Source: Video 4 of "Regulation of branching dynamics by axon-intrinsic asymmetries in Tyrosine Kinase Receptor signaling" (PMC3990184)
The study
The authors ask how axon branches form in Drosophila neurons and whether the receptor EGFR has a part in it, using fly brains and primary neurons cultured from embryos.

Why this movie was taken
It belongs to the test of endocytosis. Cultured primary Drosophila neurons express GFP-tagged EGFR (UAS-EGFR-GFP, elav-Gal4). Two panels side by side: left, without drug; right, labelled +Dyngo-4a, a dynamin inhibitor used to block endocytosis (0.14 mM, 6 min in the methods). The figure it goes with shows a growth cone before and after the drug; the two panels look like the same cell, but the caption does not say so. Yellow is raw EGFR-GFP intensity. The lines are computed outlines from thresholding that signal: white, current frame; red, 4 s ahead; blue, 8 s ahead. Red or blue showing apart from white means the outline differs between those times. The last frame shows only white, probably because no later frames exist. Frames appear to be 4 s apart. No running clock or scale bar; days in culture not stated.

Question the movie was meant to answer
How do the filopodia behave over time without and with the dynamin inhibitor?

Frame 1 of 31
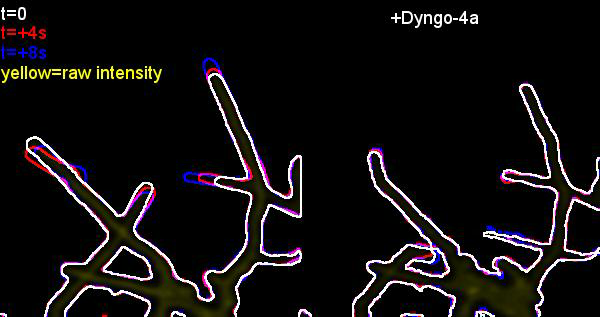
This is the growth cone of a cultured Drosophila neuron, a motile region of the neurite carrying thin filopodia. In filopodia generally, bundled actin adds subunits at the tip while retrograde flow and disassembly draw the bundle back, so the balance sets whether each one extends or retracts. The neuron expresses EGFR-GFP, and the signal marks both the receptor and, through thresholding, the cell's outline. Endocytosis normally takes receptors and membrane from the surface, with dynamin pinching off the vesicles. Dyngo-4a should block that step, so the experiment asks whether filopodial movement depends on it.

Without drug, the filopodia are already behaving independently. Over the next 8 s, one long filopodium lengthens at its tip and the side process near its base extends further, while a short neighbour draws back. Another long filopodium shifts sideways at its end, and a bulge appears along its shaft, either a bend or a new side protrusion. The shafts and central region barely move, so remodelling is concentrated distally.

With Dyngo-4a, the long filopodia persist but their successive outlines nearly coincide. Small changes remain at a side tip, a thin process and near the central region. The cell therefore looks quieter, though not frozen; one 8 s window cannot establish a drug effect.

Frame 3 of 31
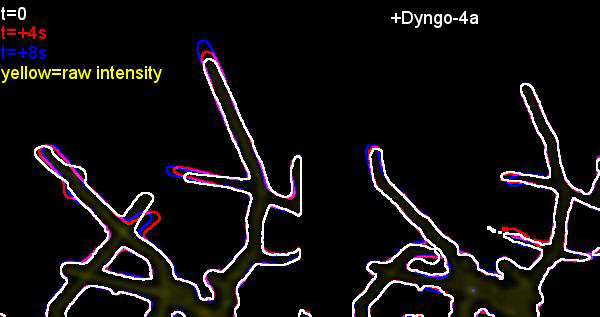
Without drug, two filopodia keep growing while their neighbours retract or swing, so each is still running its own programme. The longest one and the side process near its base advance at every 4 s step and keep going in the next 8 s, which suggests that actin assembly at these tips is outpacing retrograde flow, though actin itself is not seen.

The other long filopodium has drawn its tip back somewhat. The bulge on its shaft is lost within 4 s as another appears on the opposite side, then shrinks. That favours a transient kink over a new branch, probably from force or buckling in the actin bundle. The short neighbour first shortens slightly, then pivots abruptly about its base.

With Dyngo-4a, the long filopodia hold nearly constant length, with only small tip tilts. The thin process near the central region changes most, but its broken outline means its signal is near threshold, so apparent retraction is uncertain. The contrast between conditions persists without identifying its cause.

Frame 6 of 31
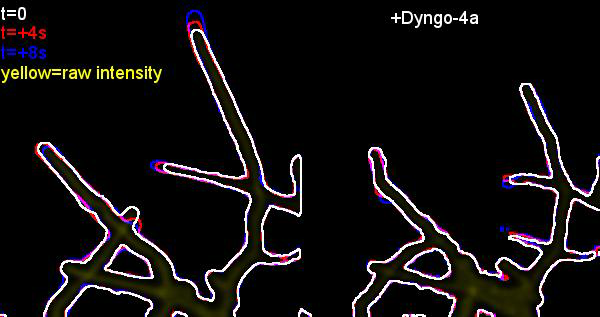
Without drug, the growth cone is running extension and retraction side by side. The longest filopodium gains roughly a quarter of its length in 12 s, and its side process also advances. Their near-steady pace suggests sustained tip assembly of actin rather than brief bursts. The short neighbour swings back across its base while shrinking to a stub, and in the next 8 s it almost merges into the shaft. Retrograde flow and disassembly probably now exceed its assembly.

The other long filopodium recovers only part of its earlier withdrawal and remains about 7% shorter than at the start, so tip assembly there has not made up the loss. Its bulge flattens without becoming a branch, supporting a transient kink.

With Dyngo-4a, both long filopodia keep nearly the same length, though one bends laterally near its tip, so the drug-treated cell is not rigid. The side tip shortens slightly. Near the base, the gap between two processes widens and closes into a loop, perhaps as they rearrange or meet, though a threshold change could contribute. Sustained tip growth is what most clearly separates the conditions so far.

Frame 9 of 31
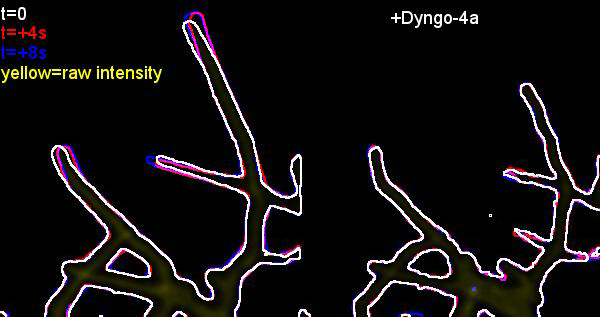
Without drug, the growth cone has finished one retraction while its growing filopodia lose their steady pace. The short neighbour reaches the shaft of the other long filopodium and is gone within 12 s, probably because actin disassembly and retrograde flow won outright. It lay in line with the process on the far side of that shaft, and the EGFR-GFP signal is brightest where they meet, so it was probably the end of a process crossing the long filopodium rather than its branch.

The longest filopodium advances for two more 4 s steps, then its tip swings aside and draws back before regaining its reach in the next 4 s. Its side process likewise extends, pivots and shortens, then starts out again. Tip assembly therefore looks less steady than I inferred earlier, although tilting out of focus could also shorten them. The other long filopodium bends over its distal half toward the longest one with its base in place, and it shortens by about 8%, so bending and net loss go together.

With Dyngo-4a, both long filopodia hold their length, and the lateral bend in one smooths out within 12 s. Only the side tip and thin process shift slightly. Bending thus persists under the drug, but large excursions of the long filopodia do not appear in this interval.

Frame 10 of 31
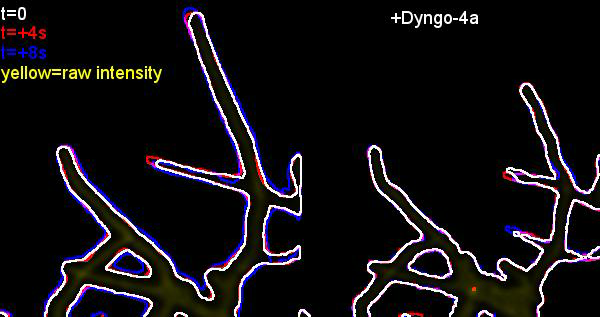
The filopodia without drug are now probing back and forth, with little net growth. The longest one has swung sideways at its tip and recovered its reach, and over the next 8 s it swings back toward where it was. Its side process has pivoted slightly; it pushes out in the next 4 s, then appears to give back about half of that gain by 8 s. Tip assembly and retrograde flow may be nearly balanced there, but this reversal falls in a step where the whole cell blurs, so it is weak evidence. The other long filopodium finishes its swing and settles.

By 8 s the shafts look wider and the enclosed gaps smaller almost everywhere at once, while the central EGFR-GFP signal dims. That pairing fits a loss of focus, not real thickening.

With Dyngo-4a, the long filopodia stay put, while the side tip pivots and the thin process appears to lengthen by 8 s. If its faint signal is reliable, short processes can still extend under the drug.

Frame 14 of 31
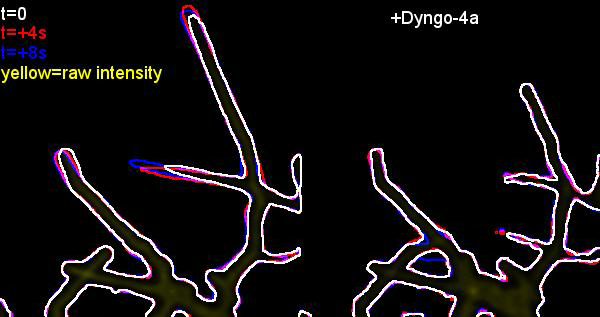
Without drug, the side process breaks out of its back-and-forth probing and starts a new burst of extension. It fluctuates in reach, shortens, then in the next 8 s lengthens by roughly 40% and passes its previous maximum. Actin assembly at its tip probably outruns retrograde flow again, although a faint tip re-entering focus could exaggerate the pace. The longest filopodium seems to creep forward and pull back, but its apparent pull-back comes in the same step as the return of sharp focus; only its advance in the next 4 s is secure.

The process closing a loop near the other long filopodium lets go and leaves a blunt stub, somewhere within the 8–12 s that blur hides. Focus alone does not explain it: the bridge was as broad as a filopodium when last sharp, and the stub remains alone over the next 8 s. Since it lies in line with the vanished short neighbour, one crossing process has probably kept retracting, past the shaft it crossed.

With Dyngo-4a, the long filopodia still hold their length while the side tip pivots. The thin process flickers in length, and isolated specks ahead of its outline confirm that its tip signal lies near threshold.

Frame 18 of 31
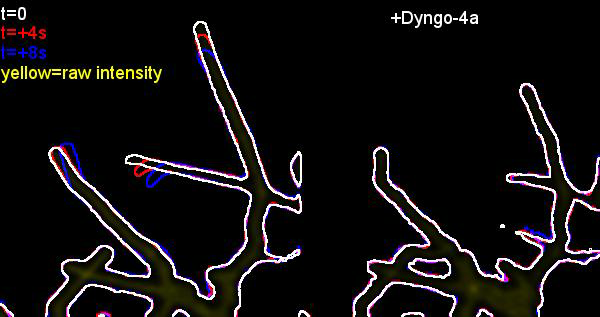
Without drug, the side process completes its growth burst and begins to fold back, so tip assembly of actin probably came as a short pulse. It gains most of its length within 8 s, then adds little more and mainly pivots. That the new length holds for several frames makes a focus artefact less likely. In the next 8 s its tip folds into a hook and its path length falls by about an eighth, so most of its lost reach is folding. Buckling or twisting of the bundle as retrograde flow takes over could do this, a guess without an actin marker.

The longest filopodium peaks early in the interval, tilts, and has already lost about a tenth of its length over the last 12 s. It then loses a further sixth in the coming 8 s with its shaft nearly in place: a retraction more than a swing. The other long filopodium first swings away, then bends toward it at the tip in the next 8 s.

With Dyngo-4a, the long filopodia keep their lengths, one tilting slightly at its tip. The basal loop narrows early, then stays put; the thin process still flickers near threshold. Small movements survive, but no comparable extension-retraction cycle appears.

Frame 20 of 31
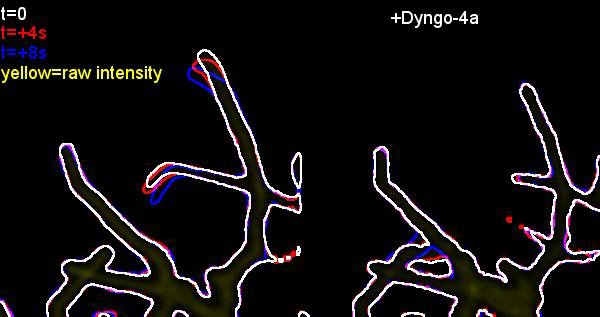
Without drug, the longest filopodium is losing ground at its tip, shortening over two successive 4 s steps with its shaft in place. In the next 8 s its end folds sideways, so retraction gives way to buckling. The side process already carries such a hook. Its fold shifts toward the base as the bent end lengthens, so its total length now changes little. In other cells, twisting of the actin shaft can buckle filopodia (PMC8960877), and in rat growth cones filopodia bend where fascin-linked actin meets more flexible, cofilin-coated actin (PMC9068697). Either could act here, but no actin marker tests it. The other long filopodium swings toward the longest one mostly within one 4 s step, then holds.

With Dyngo-4a, the two long filopodia stay put and the thin process flickers near threshold. The side filopodium, however, has begun to shorten, losing about a fifth of its length between here and 8 s before this frame and the 8 s after it. By 8 s, the process closing the basal loop also shifts outward along the shaft and widens the gap. If this is not a threshold effect, contacts near the base can still rearrange under the drug.

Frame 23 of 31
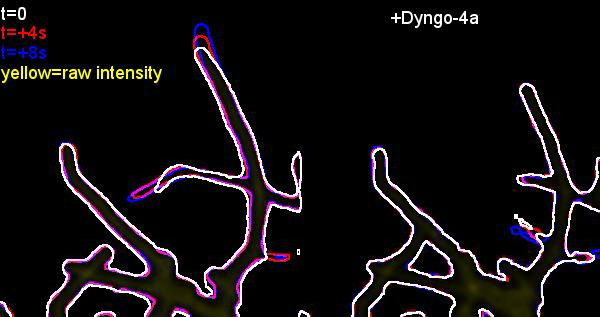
Without drug, the longest filopodium unfolds and then grows again, so its buckling was reversible and did not commit it to retraction. The fold straightens within one 4 s step, mostly by swinging the bent end upright. The tip then advances in two smaller, similar steps over the next 8 s and returns to about its length before the recent retraction, still roughly a tenth short of its maximum. The fast phase fits release of a bent, elastic actin bundle, and the slower phase renewed tip assembly, though neither is seen directly. Some shortening I called retraction may have been early folding or tilting. The hook on the side process first steepens, then swings outward and lengthens within the next 4 s; its thin tip could exaggerate the gain.

With Dyngo-4a, the process closing the basal loop slides outward along the shaft over about 12 s, then holds, leaving a wider gap. That persistence makes a real contact rearrangement more likely than threshold flicker. The long filopodia keep their lengths, but the side filopodium keeps shortening, so net loss continues slowly under the drug. The thin process changes direction with a broken, unreliable outline.

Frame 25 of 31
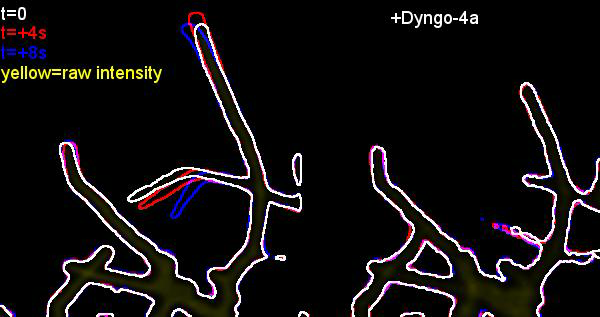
Without drug, the longest filopodium turns its recovery into new growth: its tip gains two similar steps over this interval and a third in the coming 4 s, then bends sideways by 8 s and loses some reach. Sustained tip assembly of actin probably drives the advance, and the bend again follows extension.

The side process unfolds its hook in the first 4 s step and keeps its reach through the second, so its earlier gain was more than a flicker at its thin tip. It then folds again: over the next 8 s its bend moves toward the base, its distal part swings inward, and its total length falls by about a quarter, mostly in the second step. Folding therefore probably combines with retraction by retrograde flow, although tilting out of focus could add to the loss.

With Dyngo-4a, the long filopodia still hold their length and the widened basal gap persists. The side filopodium shortens further, to roughly 60% of its starting length, without folding or swinging. This slow, one-way loss differs from the rapid cycling seen without drug. The thin process redirects, with only broken signal ahead of it, so its extension remains uncertain.

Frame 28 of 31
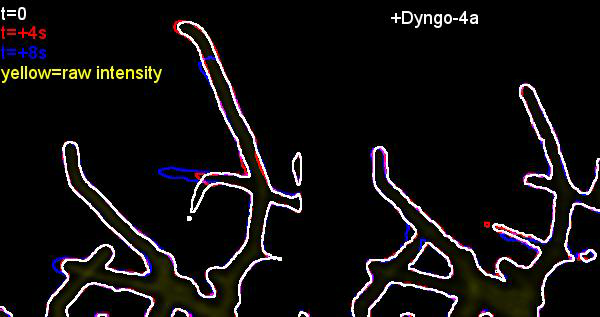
Without drug, the growth cone shows folding overtaking growth in both active filopodia. The longest one advances one more step, then its end bends over within 4 s and deepens into a hook that holds for the next 4 s. By 8 s the whole hooked end is missing, far faster than its earlier withdrawals. The bend may have collapsed onto the shaft or tilted out of focus, so I would not call this pure retraction.

The side process steepens its hook as the bend moves toward the base, apparently losing about a third of its length. The bent arm is missing at 4 s, yet by 8 s the process lies straight at roughly its hooked length. Unfolding through another focal plane explains this better than disassembly and regrowth, so I earlier probably overstated its retraction.

With Dyngo-4a, the long filopodia still neither fold nor change length appreciably. The thin process becomes more continuous but remains near threshold, and the process at the basal loop shifts slightly by 8 s.

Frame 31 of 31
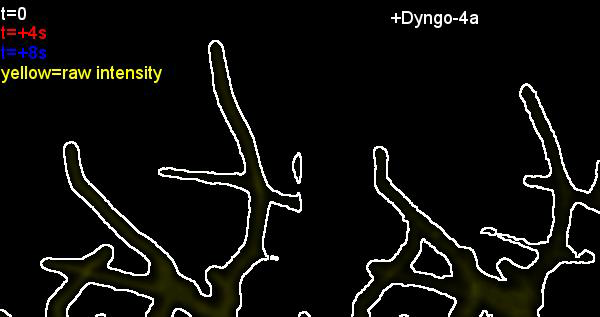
Without drug, the growth cone ends by extending again. The longest filopodium's hooked end is absent for one frame, then the filopodium stands straighter and regains a quarter to a third of the lost length in 4 s. Unfolding or return to focus plus tip assembly probably contributes; it has not fully recovered. The side process straightens and then holds its length, supporting unfolding over brief regrowth. Near the base, the corner opposite the blunt stub pushes out in two successive steps and becomes pointed. It extends in line with a process running out from the central region, probably as the end of that process, so new protrusion is not confined to the distal filopodia.

With Dyngo-4a, the long filopodia keep their length, apart from a slight tip tilt, and the side filopodium stays at a little under 60% of its starting length. The process at the basal loop shifts outward once and holds; the broken thin process remains unreliable.

Overall, rapid cycles of extension and folding appear only without drug, while slow shortening does not stop with it. This fits a need for endocytosis but does not show it: in other cells Dyngo-4a stills membrane ruffling even without dynamin (PMC13336769). Photodamage and elapsed time also remain possible.

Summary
Filopodia of this cultured Drosophila neuron probably change length through the balance of actin assembly at the tip and retrograde flow. EGFR-GFP shows their outline, while neither actin nor vesicle uptake is seen. Without drug, neighbouring filopodia act independently. The longest grows by roughly half over 0–32 s, probes, peaks near 56 s and then retracts. Its side process roughly quadruples in length by 64 s. From 68 s both fold at their ends, unfold around 84–92 s, and fold again by about 108 s. At 120 s both are straighter and still longer than at the start. The other long filopodium shortens by about a sixth in the first 36 s, then swings at nearly constant length. A short neighbour is gone by 32 s and a basal loop is open by 52 s, probably one crossing process retracting throughout.

With Dyngo-4a, the two long filopodia hold almost constant length for 120 s, with slight bending and tilting. Smaller changes continue: a basal contact shifts outward by 88 s, a thin process flickers near threshold, and the side filopodium loses about 40% of its length, mostly between 64 and 96 s.

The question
Without drug, filopodia extend, retract, swing and fold within seconds. With the inhibitor, rapid length change and folding nearly stop, but tilting, slow shortening and basal rearrangement persist. The movie answers the descriptive question clearly for these recordings. Frames 1, 9, 18 and 23 show the moving outlines without drug against nearly coincident ones with it; frame 31 shows the end states. The branches seen at the end without drug match the starting branches with drug, so this is probably one cell before and after treatment.

It answers only partly whether endocytosis drives the movement. Activity varies between filopodia anyway: without drug, the other long filopodium also holds its length after 36 s, many filopodia of undrugged neurons in the study's other recordings (Videos 1–3) keep their tips in place for two minutes, and in rat growth cones most filopodia are resting at any time (PMC9068697). Uptake is not measured, and no vehicle control or washout is shown. Dyngo-4a also inserts into membranes and stills ruffling in cells lacking dynamin (PMC13336769), so an off-target freeze would look similar. Photodamage and elapsed time remain possible. EGFR's own role is not tested.

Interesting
1. Without drug, filopodia fold and unfold reversibly (frames 18–28), and hooked filopodia also appear in the study's other undrugged neurons. The bundle may buckle under twist (PMC8960877) or bend where cofilin-coated actin makes it flexible (PMC9068697). I am confident of the bending, less of the cause, since tilting out of focus could hide ends. Fast volumetric imaging of actin and cofilin markers would test it.

2. With Dyngo-4a, the side filopodium shortens without regrowing (frames 18–25). Slow disassembly may continue while rapid cycling stops. Confidence is moderate: the signal dims by about a tenth overall and its tip could tilt, but the long filopodia keep their lengths. A membrane marker and actin speckle imaging would separate these.

3. Basal contacts rearrange in both conditions: one opens without drug, another slides outward with it. The opening without drug was partly hidden by a loss of focus at 44–48 s, but it persists afterwards. Basal changes may depend less on dynamin than tip cycling does. Confidence is low; temperature-sensitive *shibire* neurons with membrane and adhesion markers could test this and avoid the drug's membrane effects.

